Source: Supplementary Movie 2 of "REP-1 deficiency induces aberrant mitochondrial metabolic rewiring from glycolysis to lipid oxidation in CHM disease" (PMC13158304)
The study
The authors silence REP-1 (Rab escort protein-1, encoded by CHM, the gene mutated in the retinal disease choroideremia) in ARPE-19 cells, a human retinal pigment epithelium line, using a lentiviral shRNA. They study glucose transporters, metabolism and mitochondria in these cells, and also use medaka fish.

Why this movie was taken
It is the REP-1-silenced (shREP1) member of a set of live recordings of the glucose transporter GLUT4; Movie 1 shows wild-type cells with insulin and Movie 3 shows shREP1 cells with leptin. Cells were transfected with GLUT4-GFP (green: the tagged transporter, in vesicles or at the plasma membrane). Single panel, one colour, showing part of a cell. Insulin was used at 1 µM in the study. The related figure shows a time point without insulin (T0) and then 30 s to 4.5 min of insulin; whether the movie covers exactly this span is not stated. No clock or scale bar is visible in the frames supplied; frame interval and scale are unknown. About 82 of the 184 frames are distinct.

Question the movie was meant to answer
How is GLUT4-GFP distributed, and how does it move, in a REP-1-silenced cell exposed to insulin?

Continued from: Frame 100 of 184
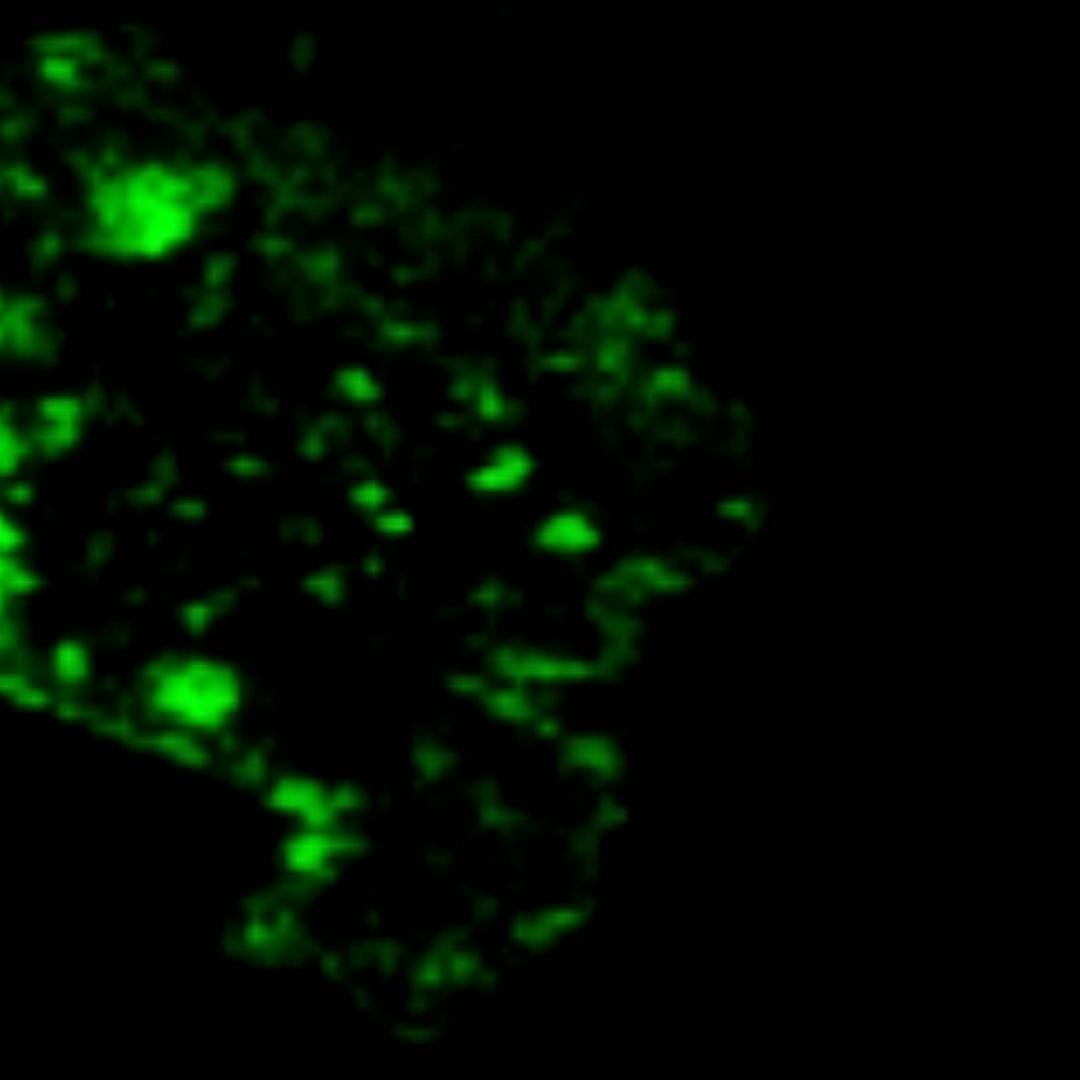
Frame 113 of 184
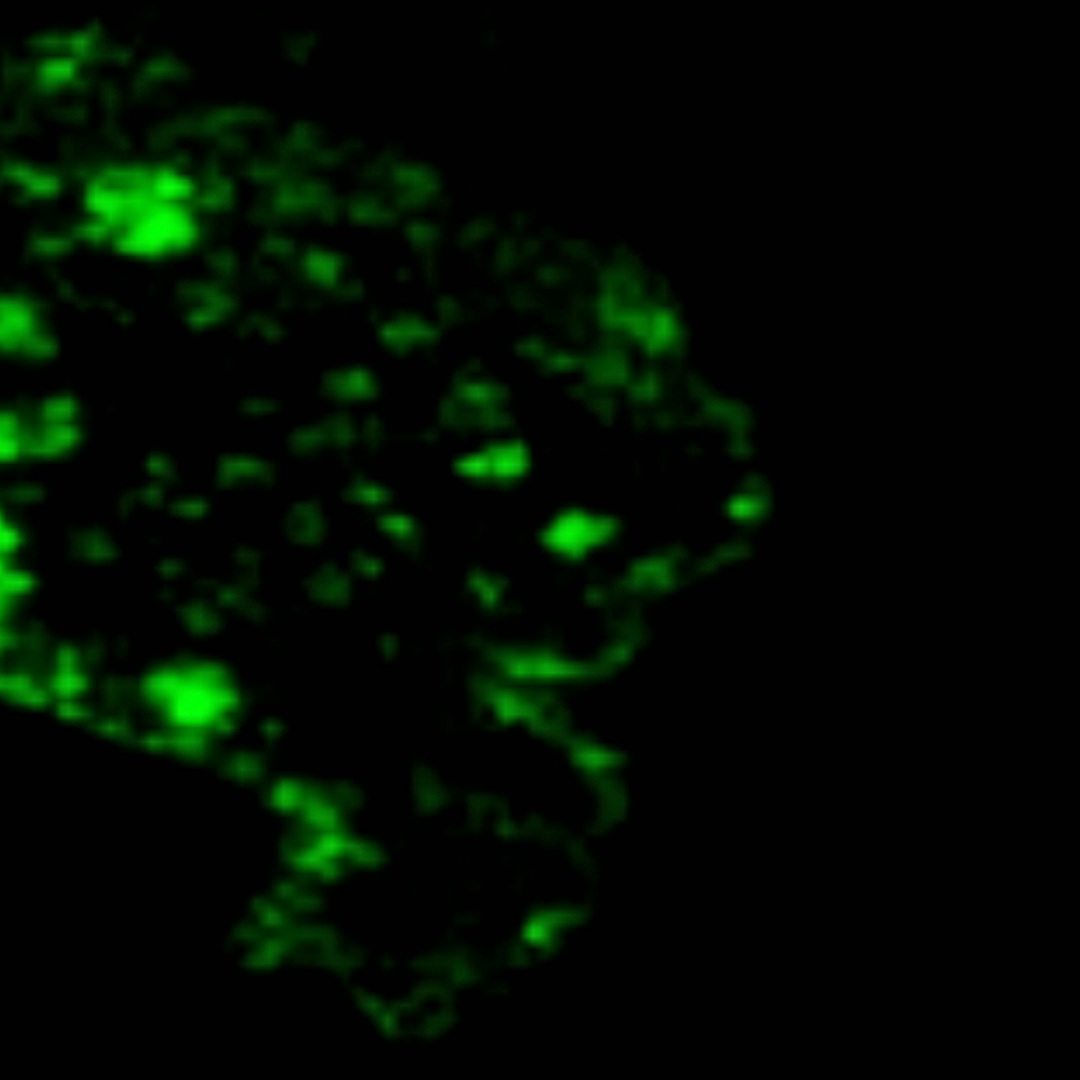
GLUT4 gains a modest foothold at the outer lobe's edge, while the large internal stores stay in place. A thin arc forms around the lobe and is still there in the current frame, and the patch at its tip brightens in place into a compact body. Local delivery of vesicles to the membrane or just beneath it would do this, but so could clustering of transporter already there, or a focus change. This slightly tempers the earlier view that surface access only flickers, although the gain is local: the lower lobe's edge mostly reshuffles, one patch rounding up and then stretching along the rim while its far end thins to a faint outline.

The two large compartments near the outer lobe keep remodelling without travelling. One narrows into an inward tail and then resolves into joined beads; the other compacts, then extends outward, consistent with endosomal tubules extending and pinching. The paired central puncta hold their spacing but dim. The neck bodies spread into one irregular cluster, again favouring linked compartments. Broad insulin-driven export remains unproven.

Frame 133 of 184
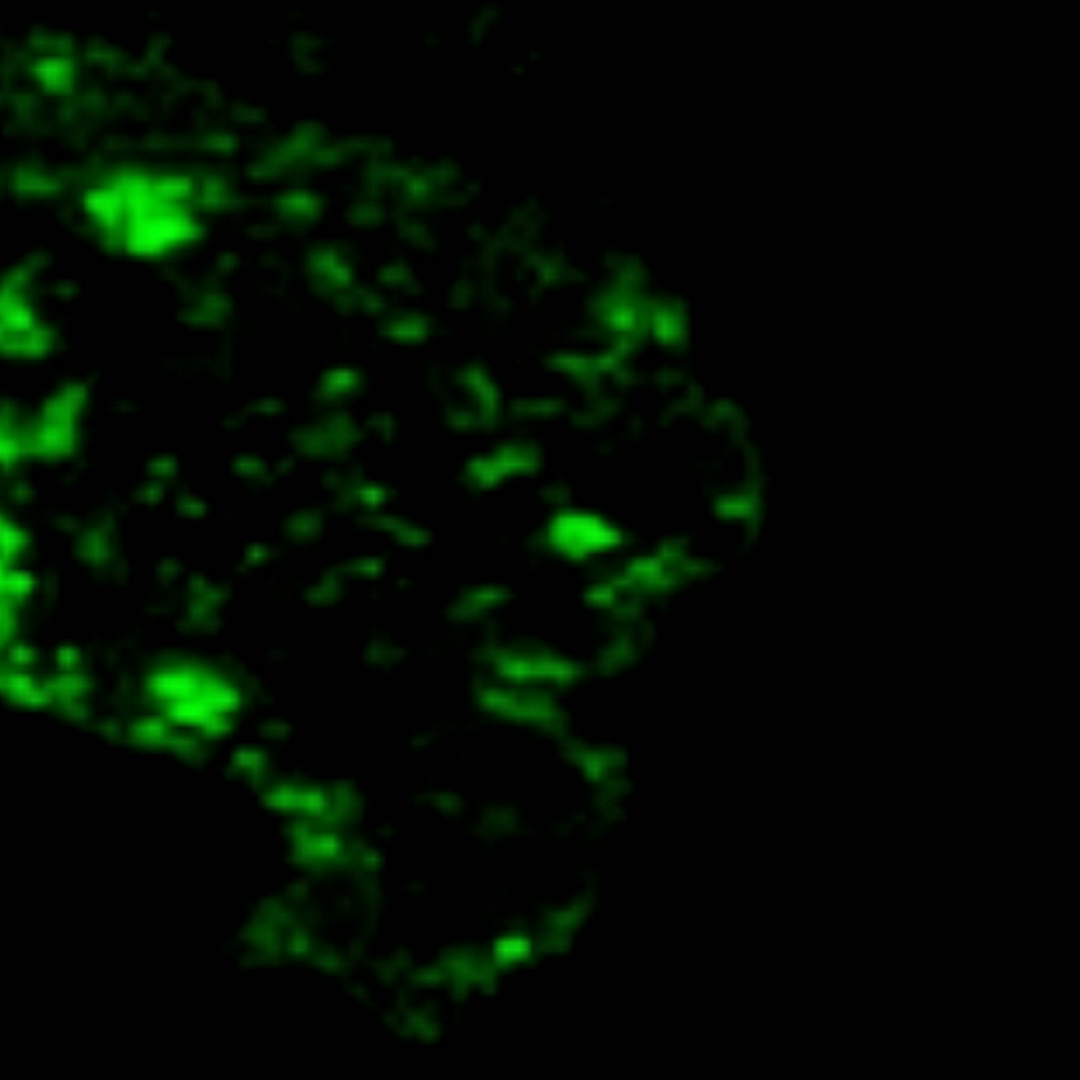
GLUT4 keeps a shifting presence at the cell edge, without building up there or draining the internal stores. The outer lobe's arc thins, becomes more continuous, then loses its lower stretch, and the compact body at its tip spreads into a band against the margin. Vesicle fusion followed by lateral spread of transporter would look like this, but so would a docked endosome flattening or a focus change. The foothold noted earlier is therefore partial and unstable. On the lower lobe, GLUT4 first traces the side more fully, then the side breaks up while patches and one bright punctum line the lower rim, again favouring redistribution over net gain.

The inner of the two compartments near the outer lobe swings from joined beads to an oblique dumbbell, then ends dimmer and irregular. Its neighbour loses its outward extension and rounds up but stays bright. One central punctum stretches into a slim tubule beside its stationary partner, so local membrane remodelling continues within a confined pool. An insulin response remains unproven.

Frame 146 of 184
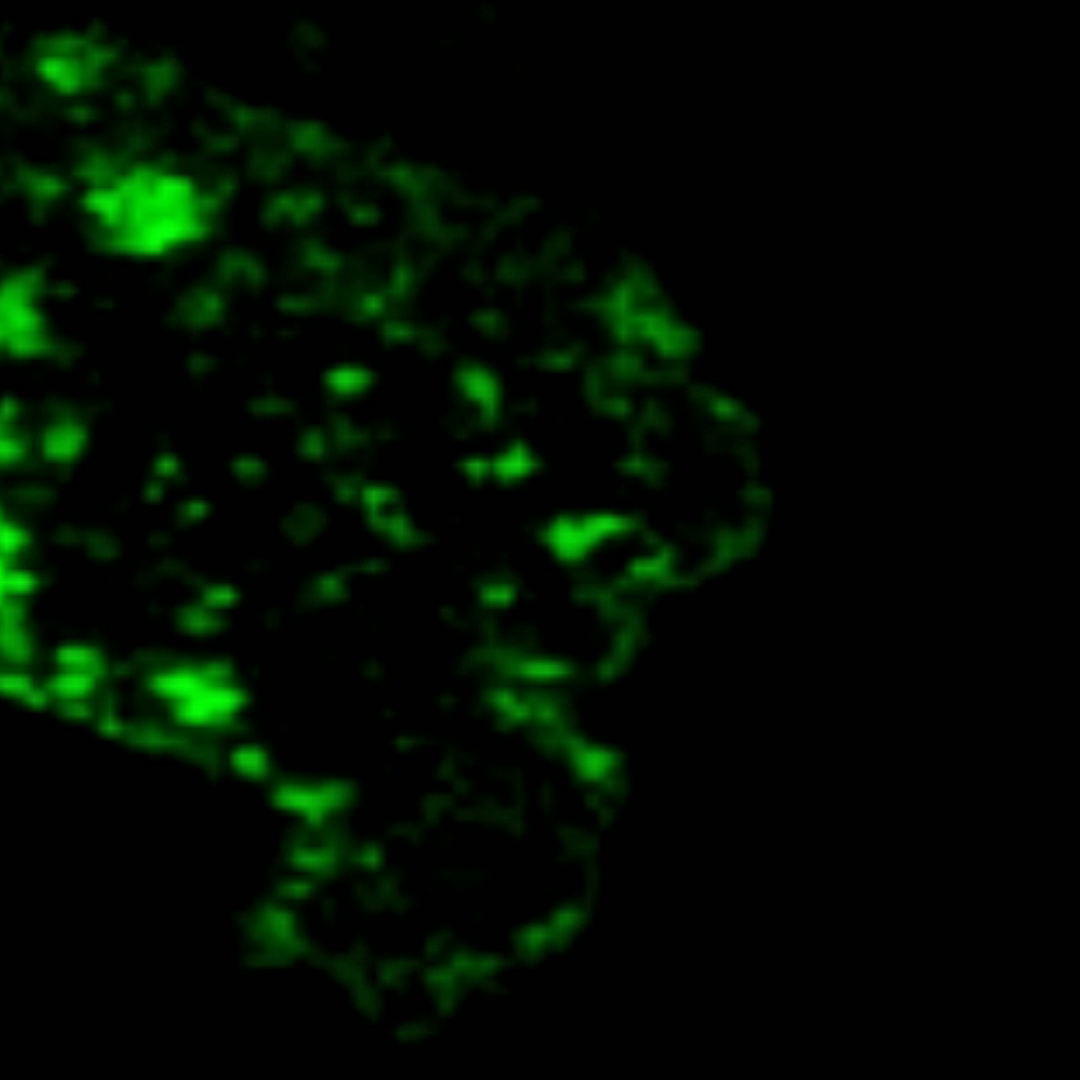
GLUT4 outlines the outer lobe more fully, while membranes in the deeper cytoplasm briefly join and separate and the internal stores are not drained. Three neighbouring central puncta become linked by a branched strand, then reappear almost where they began. Endosomes tethered in place and exchanging membrane through short-lived tubules would do this, though a tubule passing through focus could mimic it. Below them, a diffuse patch condenses into two brighter puncta, and along the lower lobe's neck a continuous strand forms, then breaks into separate bodies.

At the outer lobe, the arc becomes more continuous and stays so in the current frame, even as the band at the tip disperses; lateral spread of transporter or fresh submembrane vesicles would fit. The large rounded compartment nearby regrows an arm toward the margin, and its inner neighbour resolves into a small punctum beside a brighter body. The arm could carry GLUT4 outward, but no transfer is visible. The lower lobe loses its bright rim punctum as its shoulder brightens. This is a modest surface or near-surface gain that accompanies steady or rising internal label, so it does not show net export, and insulin dependence remains unclear.

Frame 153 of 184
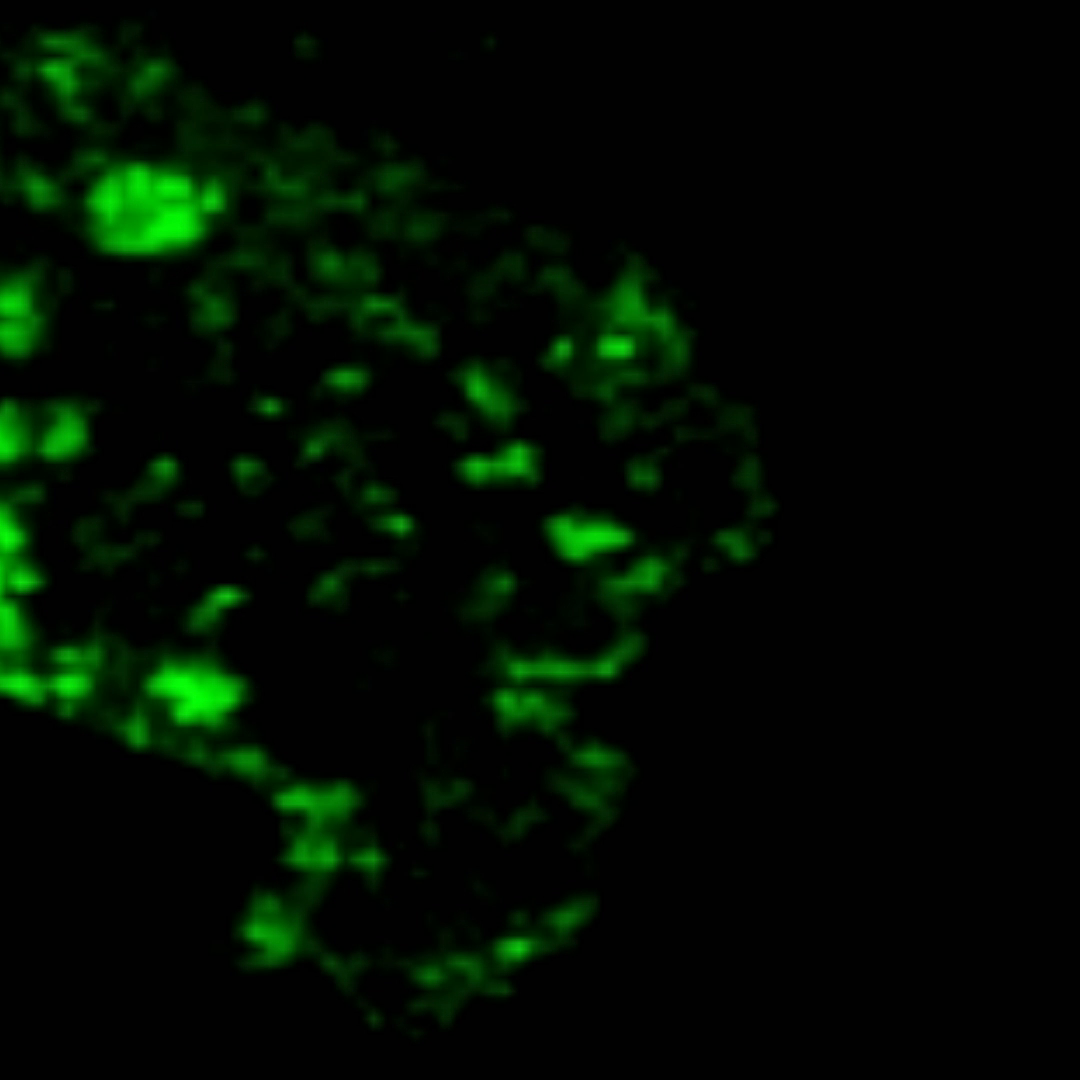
GLUT4 loses continuity around the outer lobe, its internal compartments fold up and reconnect, and the strongest edge gain is a bright cluster at the lower lobe's near corner. There, diffuse label condenses and its mean signal rises by about half in this step. Vesicles gathering beneath the membrane, or a compartment moving into focus, could do this; insertion cannot be told from clustering.

The arm that might have carried transporter outward shortens and thickens back into its parent compartment, while the adjacent rim becomes patchier. That weakens the export reading and favours a transient tubule, or a body rotating through focus. Its inner neighbour's punctum and brighter body rejoin as a dumbbell, suggesting they are linked or closely tethered.

Two bright puncta appear just inside the outer lobe's shoulder, where GLUT4 had been diffuse, with no traceable origin. In the cleft, separate strands line up into a continuous band. The lower lobe's shoulder dims as a rim punctum brightens.

The largest body remains bright but now looks like several packed subunits, supporting a vesicle cluster. These changes appear in a single step, so their order and any insulin dependence remain unresolved.

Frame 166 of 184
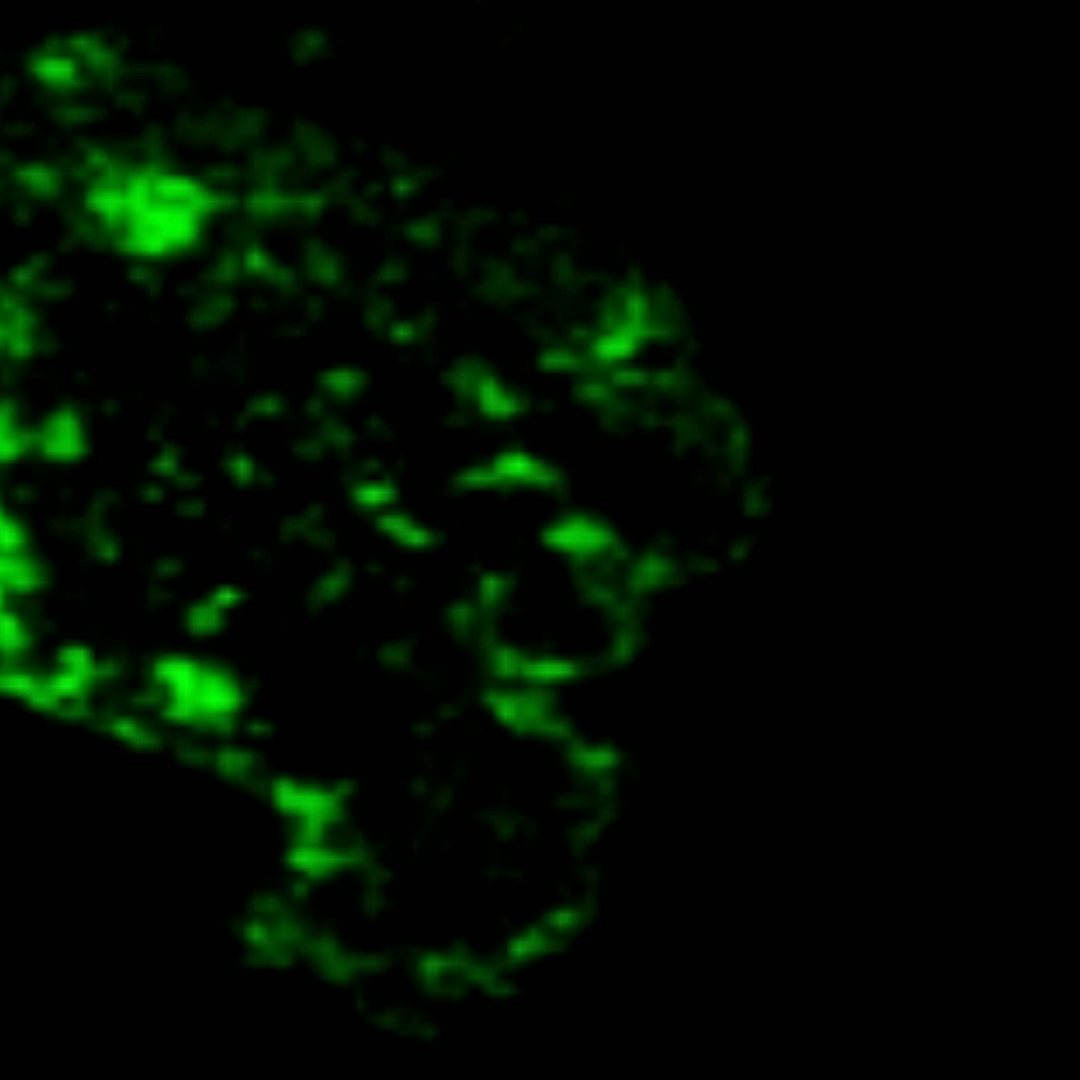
GLUT4 still circulates locally, with compartments reshaping in place while the rim's label is reshuffled. The largest body loses its rounded outline and becomes ragged but stays bright, which fits a loosened vesicle cluster better than emptying. Near the outer lobe, the large compartment draws out into a spindle and then compacts to an oval, while its inner neighbour changes from a dumbbell to an arched strip. Two adjacent central puncta brighten without travelling, so local fusion or focus is likelier than outward transport.

Beside the cleft, GLUT4 first extends along the margin, then outlines much of a rounded dark area. This could be a folded cell edge or a vacuole's membrane.

The inner of the two puncta at the outer lobe's shoulder is lost, the lobe's tip patch fades, and a thin arc remains. The lower lobe's rim becomes smoother, then patchy again, though more of its side is traced. Surface access is still patchy, and insulin dependence is unresolved.

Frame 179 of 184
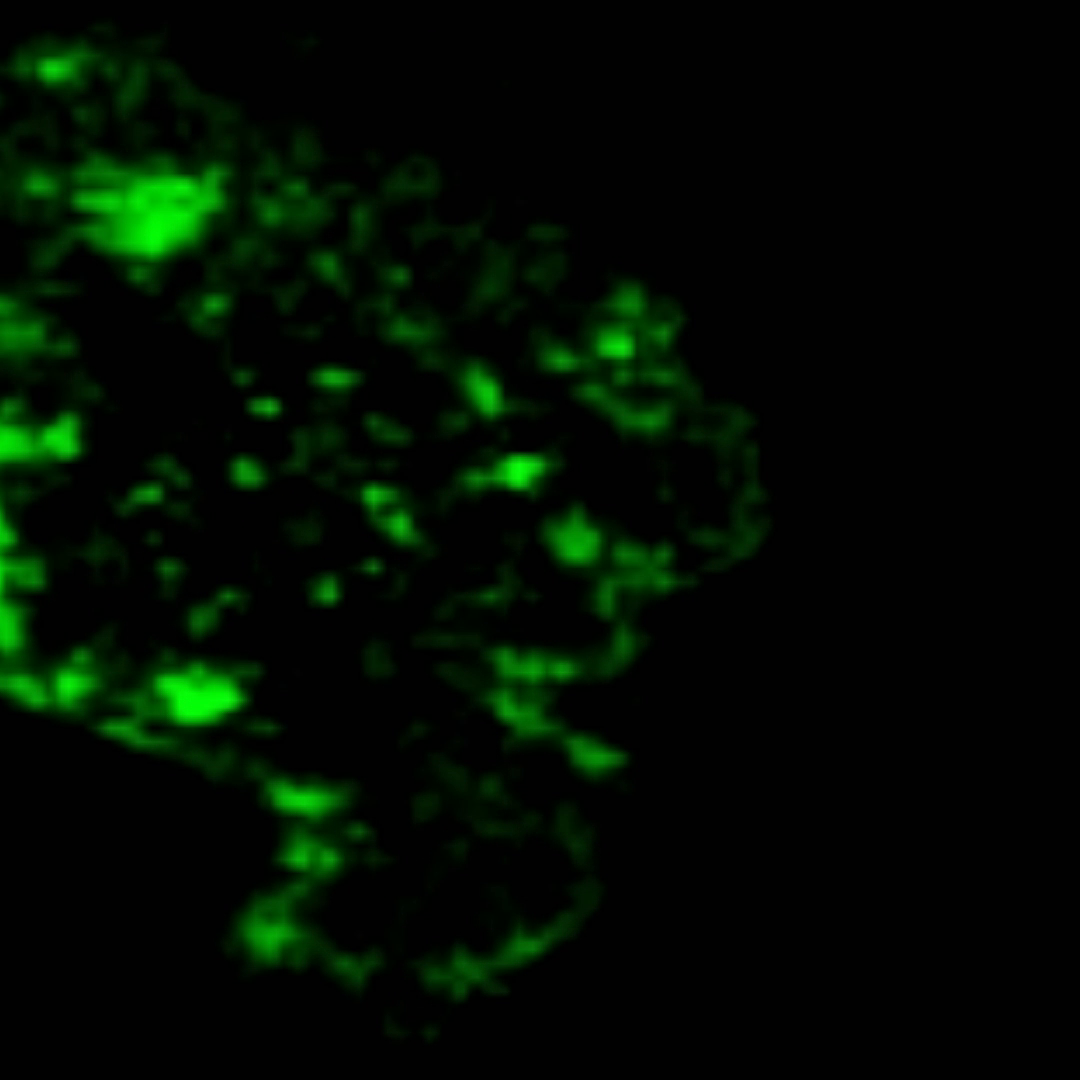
GLUT4 compartments again extend and retract in place near the margin, without the large stores emptying. The rounded compartment at the outer lobe pushes a branched arm toward the edge, then rounds up, leaving a separate labelled cluster beside the margin. That could be a tubule severed to release a carrier, but retraction beside existing membrane is equally possible. The neck structure parts into two bodies, as it has before, while the cluster at the lower lobe's near corner swells to its brightest so far, possibly by local fusion or further vesicle arrival.

One central punctum dims and recovers without moving, so focus or brief membrane exchange is likelier than transport. A small ring below the largest body gives way to a punctum, perhaps a hollow endosome collapsing or turning.

The outline beside the cleft opens on its inner side, weakening the vacuole reading. GLUT4 briefly outlines a bulge below the lower lobe, then is lost there as the adjacent rim becomes more continuous; the outer lobe regains a thin outline. Edge label is therefore still reshuffled in most places, with the corner the exception: its gain has held over several intervals, though it may be vesicles beneath the membrane and no general insulin-driven gain is evident.

